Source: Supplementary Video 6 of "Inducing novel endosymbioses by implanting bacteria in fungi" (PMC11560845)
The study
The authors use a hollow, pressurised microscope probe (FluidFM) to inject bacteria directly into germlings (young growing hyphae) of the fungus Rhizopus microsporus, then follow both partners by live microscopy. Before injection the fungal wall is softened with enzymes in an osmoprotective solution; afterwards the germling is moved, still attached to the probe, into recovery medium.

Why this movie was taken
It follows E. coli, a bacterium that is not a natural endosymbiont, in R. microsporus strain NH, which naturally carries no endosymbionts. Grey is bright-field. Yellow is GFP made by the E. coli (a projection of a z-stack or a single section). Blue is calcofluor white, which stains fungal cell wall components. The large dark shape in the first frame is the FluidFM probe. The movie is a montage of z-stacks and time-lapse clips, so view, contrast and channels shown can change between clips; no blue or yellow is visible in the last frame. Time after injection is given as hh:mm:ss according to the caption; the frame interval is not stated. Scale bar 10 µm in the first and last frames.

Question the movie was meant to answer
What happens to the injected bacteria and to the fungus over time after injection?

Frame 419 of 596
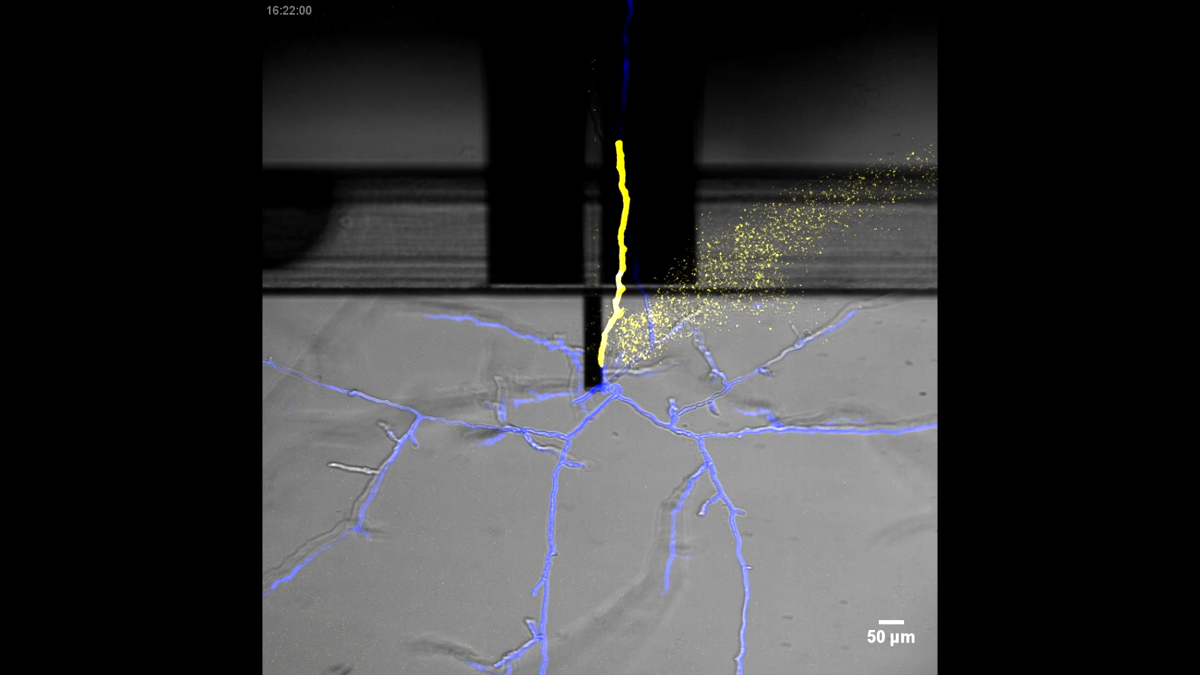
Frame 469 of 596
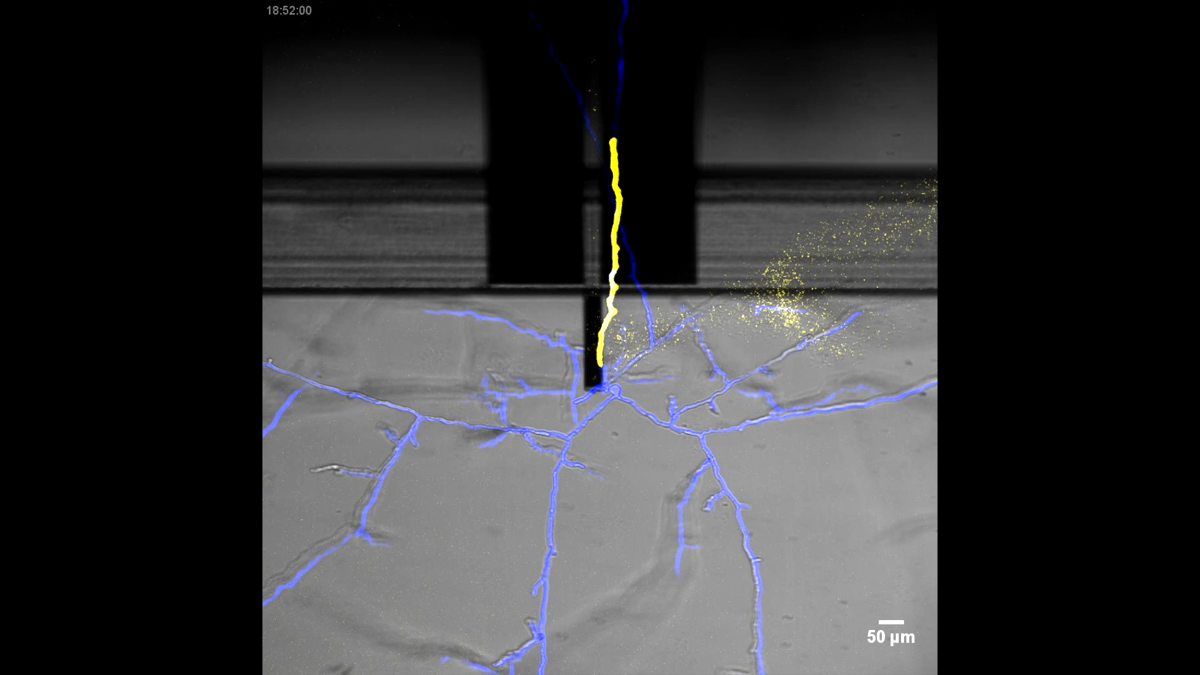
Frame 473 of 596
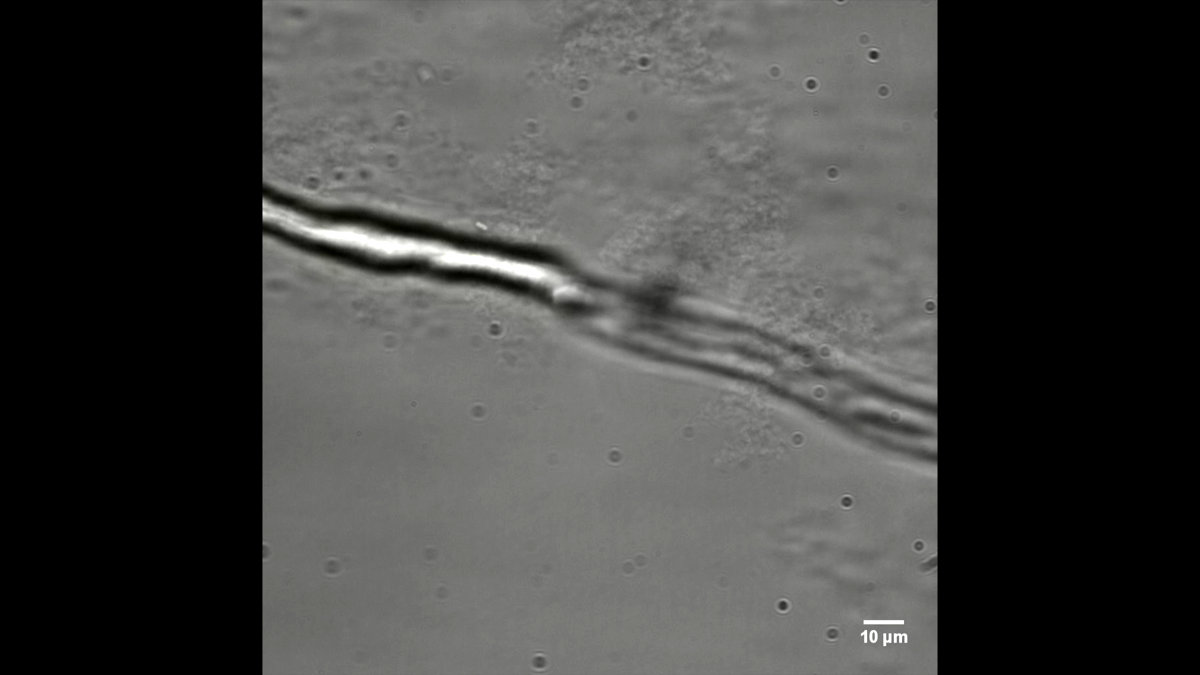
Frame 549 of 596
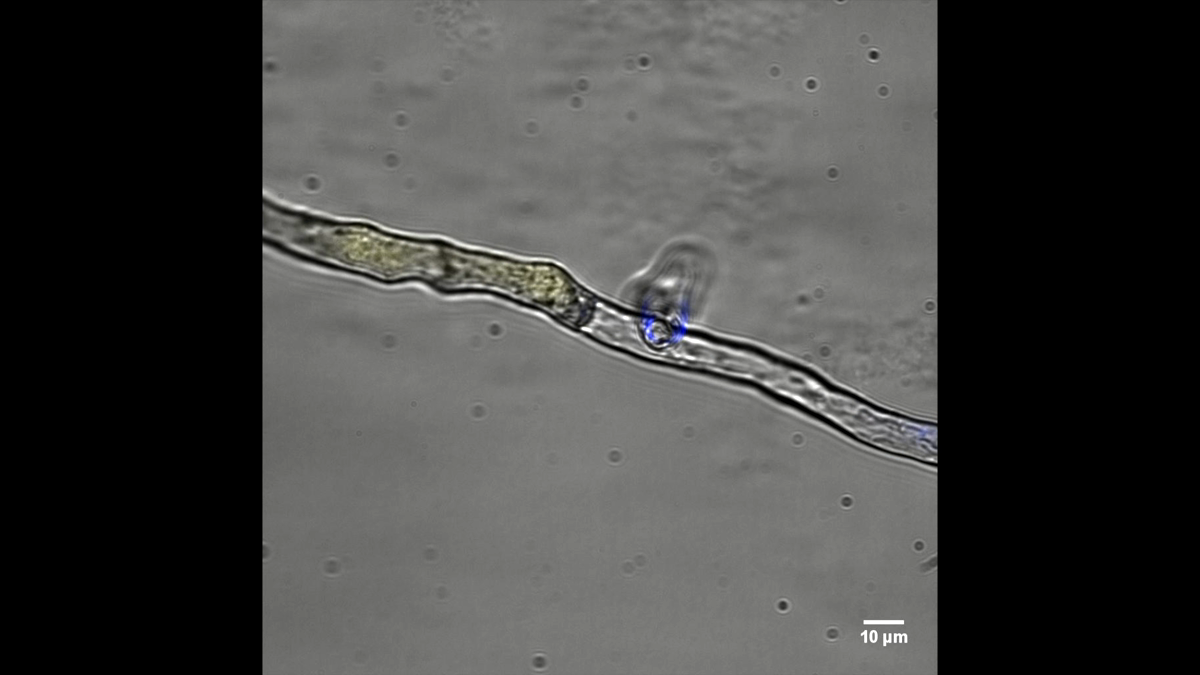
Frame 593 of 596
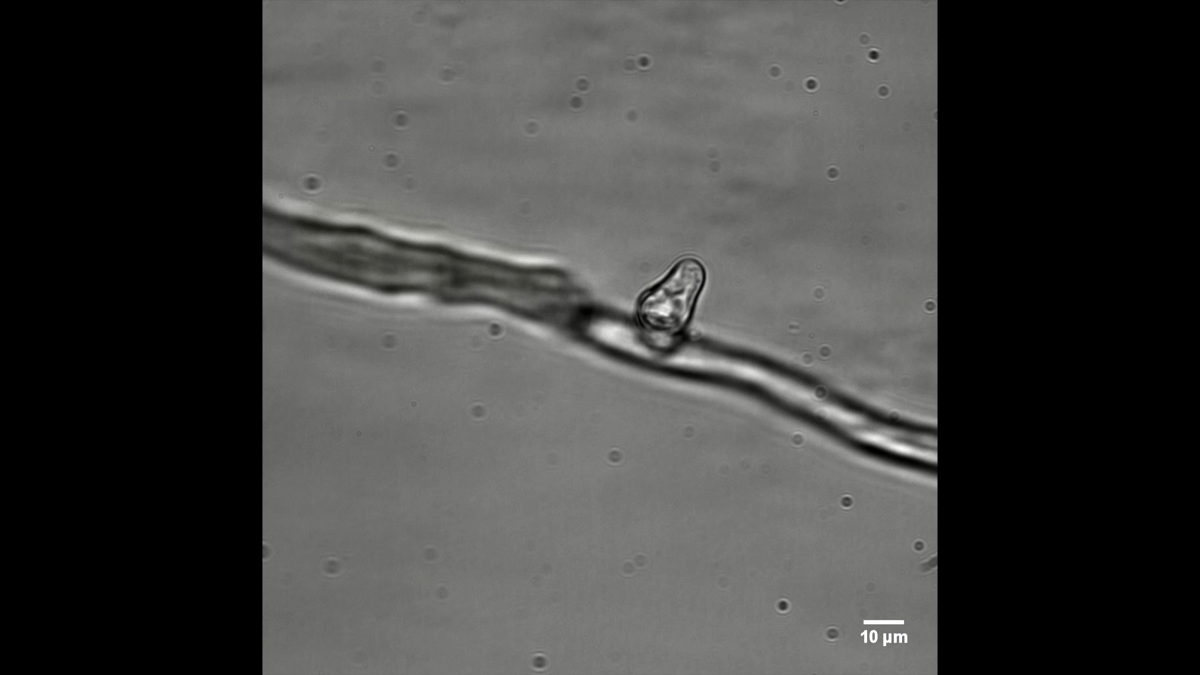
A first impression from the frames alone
Calcofluor labelling changes abruptly at the cross-wall: the packed compartment's wall appears unlabelled. The notes use calcofluor only to identify the septum. The step in labelling is a separate observation. At planes where the bacteria-free side is labelled along tens of micrometres, the outline of the packed side is sharp but carries no evident calcofluor. This includes the short stretch next to the band at frame 508, where little GFP is overlaid to mask it. The infected hypha was calcofluor-positive between its bacterial masses at about 09:37. The wall of the dead or infected compartment may therefore have been altered or degraded, its dye displaced or quenched, or part of the label on the bacteria-free side may be internal. A weakened wall would also offer a cause for the earlier release of bacteria. Tilt, single-section display and light scattering by packed cells are the main alternatives, and this may not be the stretch imaged at 09:37.

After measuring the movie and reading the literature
Less blue wall stain around trapped bacteria
In one hypha, the stretch packed with bacteria gives a weaker blue wall-stain signal than the bacteria-free stretch across the cross-wall; some stain is still measurable near the cross-wall, and the movie cannot tell real loss of stain from light being blocked or bent by the bacteria.

What cannot be tested comes first. The raw calcofluor stack, a second dye, and bead-filled or killed controls are unavailable, and no other opened movie shows calcofluor (0 of 3). Everything below is one hypha and one cross-wall.

When E. coli fills a stretch of Rhizopus hypha, the fungus walls it off. At the end of Video 6 the bacteria-free side of that cross-wall looks blue with calcofluor and the packed side does not. The first reader asked whether the infected wall had lost its stain, which might help explain the earlier escape of bacteria.

The step is real as seen, in a focus series of 25 planes. Two things exaggerate it. Yellow haze covers the packed side and cancels blue. And a sharp outline without blue proves nothing, because the clean hypha also shows one at frame 540.

Is stain hidden under the yellow? Near the cross-wall, yes. At frame 505 the packed core at 220-330 px becomes net blue, in the same plane where the clean side rises; dye-free planes show none. This is essentially one plane, and windows farther from the septum show 0%. I then fitted the blue channel, which GFP barely enters, window by window. Clean hypha gave 41-83 and dye-free controls -22 to 13. Five of five packed windows near the septum gave 32-41; eight of eight farther away gave -12 to 17, no clear signal. Changing template and curve order left all 13 packed windows below the clean median in 6 of 6 fits, although how many exceed the null varied from 2 to 12. So "unlabelled" is wrong near the septum, but a deficit survives removal of the yellow. That overturned my first reading, which was pure display.

The cause is open. Packed bacteria change the bright-field strongly with focus and may scatter or absorb the dye's light; I rate this about 50%. A filled or dead hypha may simply stop gaining stain while living hyphae, which start unlabelled and turn blue later, continue; about 30%. Wall degradation has least support: the outline stays sharp, and one packed stretch of the earlier wide clip still reads high in blue at 17:22-18:52, though bright-field cannot be removed there. Against that, a distal packed stretch is weak, but compression makes it untrustworthy.

The paper uses calcofluor to show the wall and does not make this comparison (Figs 1 and 2; supplements). The nearest opened paper shows septa around symbiont mutants in calcofluor-stained hyphae, with no such deficit in the passages read. What is left as new is one unreplicated deficit of unknown cause.

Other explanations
1. Real partial deficit, because the trapped or dead stretch stopped gaining label while living hyphae kept gaining it, about 30%. For: the deficit above; new hyphae start unlabelled and turn blue over hours; clean hypha beyond the upper packed end brightens between 12:22 and 18:52 while packed core there reads B 0-20 against about 10-30 just beyond. Against: the clean hypha itself fades towards that end, and blue inside saturated yellow is unreliable after compression. 
2. Wall degraded, or dye displaced or quenched, about 8%. For: the deficit; the compartment released bacteria. Against: outline stays sharp; rows 272-276 in the wide clip read B 251-255 when packed at 17:22-18:52, though bright-field cannot be subtracted there. No enzyme or dye-binding test exists here. 
3. Clean-side blue is partly internal or out of focus, so no wall difference is needed, about 12%. For: it is patchy and central with no bright lateral lines at mid-plane. Against: a lower wall seen face-on looks the same. 
4. Tilt alone, low: GFP depth dips leftwards, but letting the dye profile shift up to 5 planes did not restore the clean level.

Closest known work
Nearest: PMC10746252 (opened): M. rhizoxinica lacking MTAL2/3 in calcofluor-stained R. microsporus, septa formed; it cites MTAL1 mutants trapped and dying. Same: calcofluor and septa around bacteria. Differs: symbiont mutants; passages read do not report lower wall label on the bacterial side. PMC11560845 (source, opened): same septum, no such comparison. PMC4166002 (opened): calcofluor labels the R. microsporus wall; symbiont chitinase softens it locally; its E. coli expression host showed no chitinolytic activity, which does not favour wall digestion by E. coli. Searches on calcofluor loss in bacteria-filled or dead hyphae gave nothing matching (abstracts only). Left as new: only a lower blue signal beside one septum, cause unknown.

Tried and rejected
My first draft called this mostly a display artefact; the windowed fits went against it, since the GFP-free blue channel is also lower, so it was withdrawn. A table in a check was mis-indexed and redone in a check. The script in a check stopped with an error after drawing its maps; only the maps are used. Blue inside thin or saturated yellow hyphae in the wide clip was rejected as a measure because yellow objects have compression outlines, free bacteria on the probe included. Saturated pixels (7.8% of the packed core at frame 505) were excluded. Whether the final septum is the upper or lower end of the earlier packed stretch could not be established. Fit order matters: one clean window failed in one of six fits.

